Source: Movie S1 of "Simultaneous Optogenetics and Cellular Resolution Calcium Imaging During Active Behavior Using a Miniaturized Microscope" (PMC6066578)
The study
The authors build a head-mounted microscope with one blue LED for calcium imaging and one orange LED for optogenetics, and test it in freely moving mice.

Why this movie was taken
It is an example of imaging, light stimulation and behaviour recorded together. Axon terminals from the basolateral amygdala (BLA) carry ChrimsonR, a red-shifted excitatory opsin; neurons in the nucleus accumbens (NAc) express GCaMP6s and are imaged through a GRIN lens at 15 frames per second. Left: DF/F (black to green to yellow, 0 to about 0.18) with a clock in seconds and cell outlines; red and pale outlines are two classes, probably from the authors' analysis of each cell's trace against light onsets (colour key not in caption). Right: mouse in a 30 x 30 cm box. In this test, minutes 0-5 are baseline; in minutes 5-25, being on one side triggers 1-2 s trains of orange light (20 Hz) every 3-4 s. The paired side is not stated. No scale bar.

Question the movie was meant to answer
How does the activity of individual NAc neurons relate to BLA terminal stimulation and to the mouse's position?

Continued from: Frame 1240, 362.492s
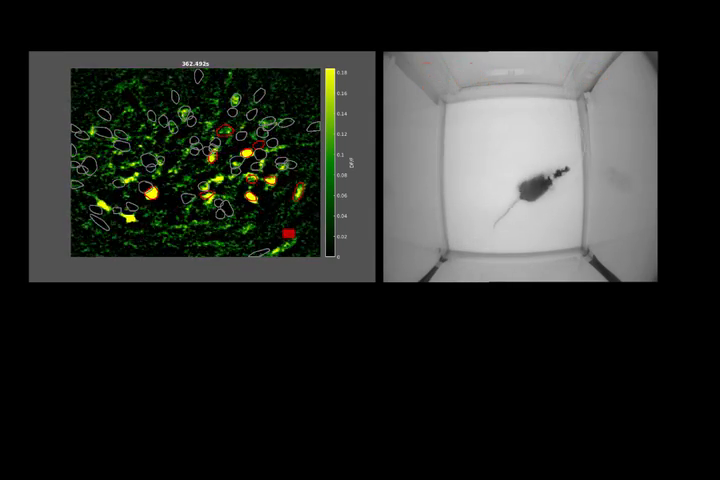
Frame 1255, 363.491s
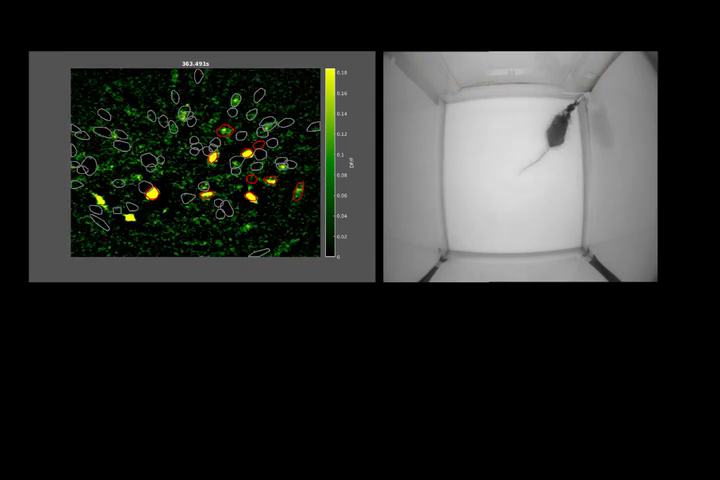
BLA terminals are released from drive, and the NAc response separates into fast and slow components. The light marker disappears between 362.5 and 362.7 s, ending a train of about 1 s. The smallest right-hand red-outlined cell fades to background by 363.3 s and the far-right one dims. The central, upper-right and two lower-centre red cells stay strongly active, probably through slow GCaMP6s decay plus some continued firing. The left red cell again shows no reset.

The streaks and lower-edge signals fall away within about a second of light-off, even as the mouse walks briskly toward its usual corner. Locomotion alone therefore does not produce them, and calcium in dendrites or neuropil driven by the train fits better here, although head motion could still contribute.

No pale cell switches on within this first second after light-off, so if rebound from inhibition occurs it is not immediate. The mouse heads into its usual corner after the response is established, as it also did after the first train; two cases cannot separate reinforcement from habit.

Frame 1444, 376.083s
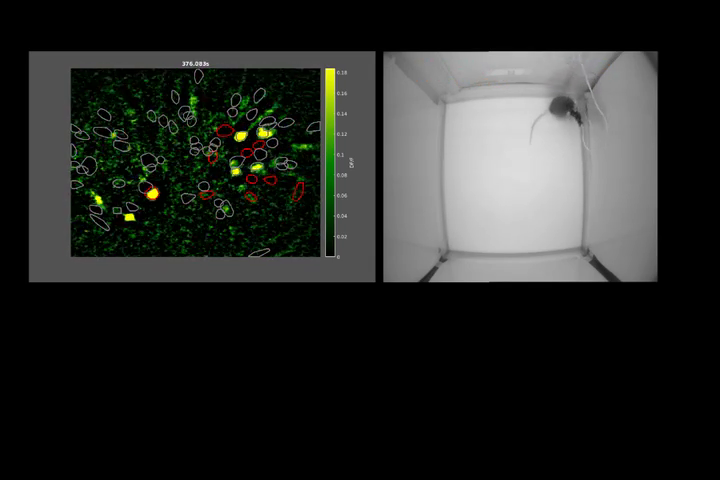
BLA drive continues at 5 s intervals (light at about 366.6-367.5 and 371.7-372.5 s), but the NAc light-excited ensemble narrows again after its broad response on re-entry. Two right-hand and two lower-centre red-outlined cells answer both trains, though they need about 0.6 s to rise. The central cell is weaker each time, and the upper-right and large upper-centre ones barely respond. By 374.1 s only one lower-centre responder is strong. This fits terminals or cells that recover during a pause and then depress with repeated trains.

Between 364 and 365.7 s, 1.5-3 s after light-off, four cells outside the red class become bright. Three persist at 367.7 s, so the train does not uniformly suppress them; late release from inhibition and other sustained input both remain possible. From 366.1 s the centre-right pale cell switches on again, and its curved process follows by 366.5 s, before the train could have acted. This repeats the earlier pairing of soma and dendrite without light.

By 376.1 s a different pale group is active on the centre-right. The mouse stays in the corner, reorienting, so location alone cannot select these cells.

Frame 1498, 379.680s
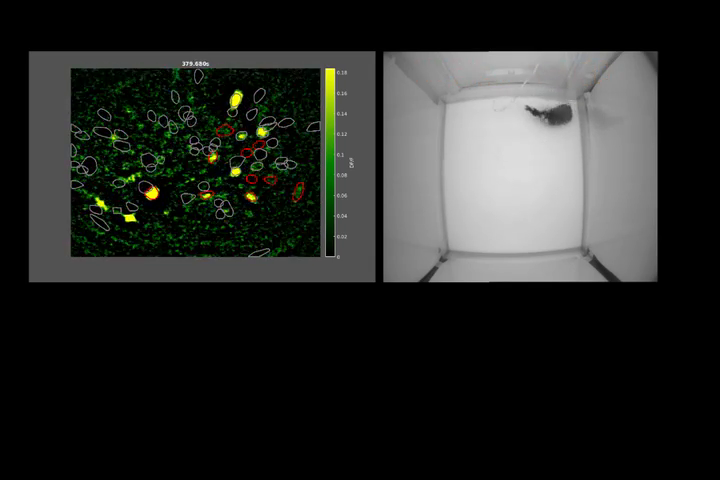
BLA terminals are driven again, and the NAc answers with the central cell back in the ensemble. Light is on by 376.7 s with the brief red-outlined responders still dim. By 377.3 s the lower-centre and right-hand ones are active, and the central one rises from 377.5 s, just as the light ends, to its strength on re-entry. It has lagged before, probably because it needs more summed input. Its return without a pause in stimulation points to fluctuating excitability in that cell, whereas the smallest right-hand red cell gives its weakest response yet and the upper-right ones stay nearly silent, as continuing depression would predict. The right-hand cells dim by 379.1 s, while the central and lower-centre ones decay more slowly.

A pale upper cell switches on abruptly at 378.1 s, after light-off and while the mouse is still, so movement onset did not trigger it. A centre-right pale cell dims from the start of the train and is bright again at 378.7 s, about a second after it ends, as brief local inhibition would predict, but its active neighbours do not dim, so spontaneous fluctuation remains possible. The mouse reorients along the adjacent wall only by 379.7 s.

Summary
Medium spiny neurons of the nucleus accumbens (NAc) fire when excitatory inputs converge on them, and glutamate from basolateral amygdala (BLA) terminals is one such input. Before light was available (280-300 s), sparse ensembles turned over spontaneously. From 303.5 s, as the mouse crossed the midline, trains of about 1 s drove BLA terminals every 5 s until 348.5 s. Most red-outlined cells brightened within 0.2-0.8 s, outlasted the light and fell to half 1-5 s after light onset, some not resetting between early trains. Four cells answered essentially every train. The others weakened with repetition: the smallest right-hand one fell from about 0.17 to 0.05 DF/F, and responses started later.

When the mouse was in the other half (about 353-361 s), light and nearly all red-cell responses stopped. Both returned on re-entry at 361.5-362.5 s, broadly at first, then more narrowly, although the central cell returned in full at 377.5 s. The left red cell, silent until the first train, stayed bright even during the absence. Pale cells kept turning over, but hardly any switched on strongly during a train.

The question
The movie answers this partly. The link to stimulation is clear: a red subset follows 14 marked trains, including while the mouse is nearly still (308.5-310 and 348.9-349.3 s), and falls silent without light. This fits BLA excitation, although the movie has no opsin-free control and cannot show that the connection is monosynaptic; slices show that such connections exist [PMC10645419].

The link to position is mostly indirect: location gates light, which drives the red cells. Trains began as the mouse entered the paired half (303.5 and 361.6 s), the second time off the earlier 5 s rhythm. Pale ensembles changed while the mouse stayed in one corner, so location alone cannot select them. With one full excursion, place coding and place preference remain untested.

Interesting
1. The core responders are reliable, but others decline over repeated trains and partly recover after the 12 s pause. This fits synaptic depression, while the central cell's full responses at 339.5 and 377.5 s suggest fluctuating excitability. Confidence in the decline and partial recovery is high; in its cause, low. Varying inter-train intervals at fixed behaviour, with slice recordings of BLA synaptic currents, would separate them.

2. Strong switch-ons of pale cells (about 40 while trains were running) avoided 0.2-1.4 s after light onset and were commonest 3-4 s after it, with no such pattern in baseline. This could be local inhibition followed by release, or a consequence of how the authors sorted cells. One small pale cell does follow the trains. Confidence is moderate in the timing, low in the cause. Blocking GABA receptors locally, or unsorted cells with randomly timed trains, would test it.

3. The left red cell switches on with the first train and stays bright through 12 s without light. It could be held in sustained firing, have calcium that never cleared, or have a misestimated fluorescence baseline; the display ceiling hides smaller changes. Confidence in the persistence is high; in sustained firing, low to moderate. Raw fluorescence and longer light-free periods, then cell-type labelling, would test this.

4. One curved process lights up four times (280.5, 327.9, 341.9 and 366.5 s), each time with the same pale cell and each time starting without light; in the first the mouse is motionless. It is probably that cell's dendrite, carrying back-propagating spikes or dendritic plateaus. Confidence is moderate to high that it is a dendrite, low on the mechanism. Sparse GCaMP labelling with two-photon imaging would test this.

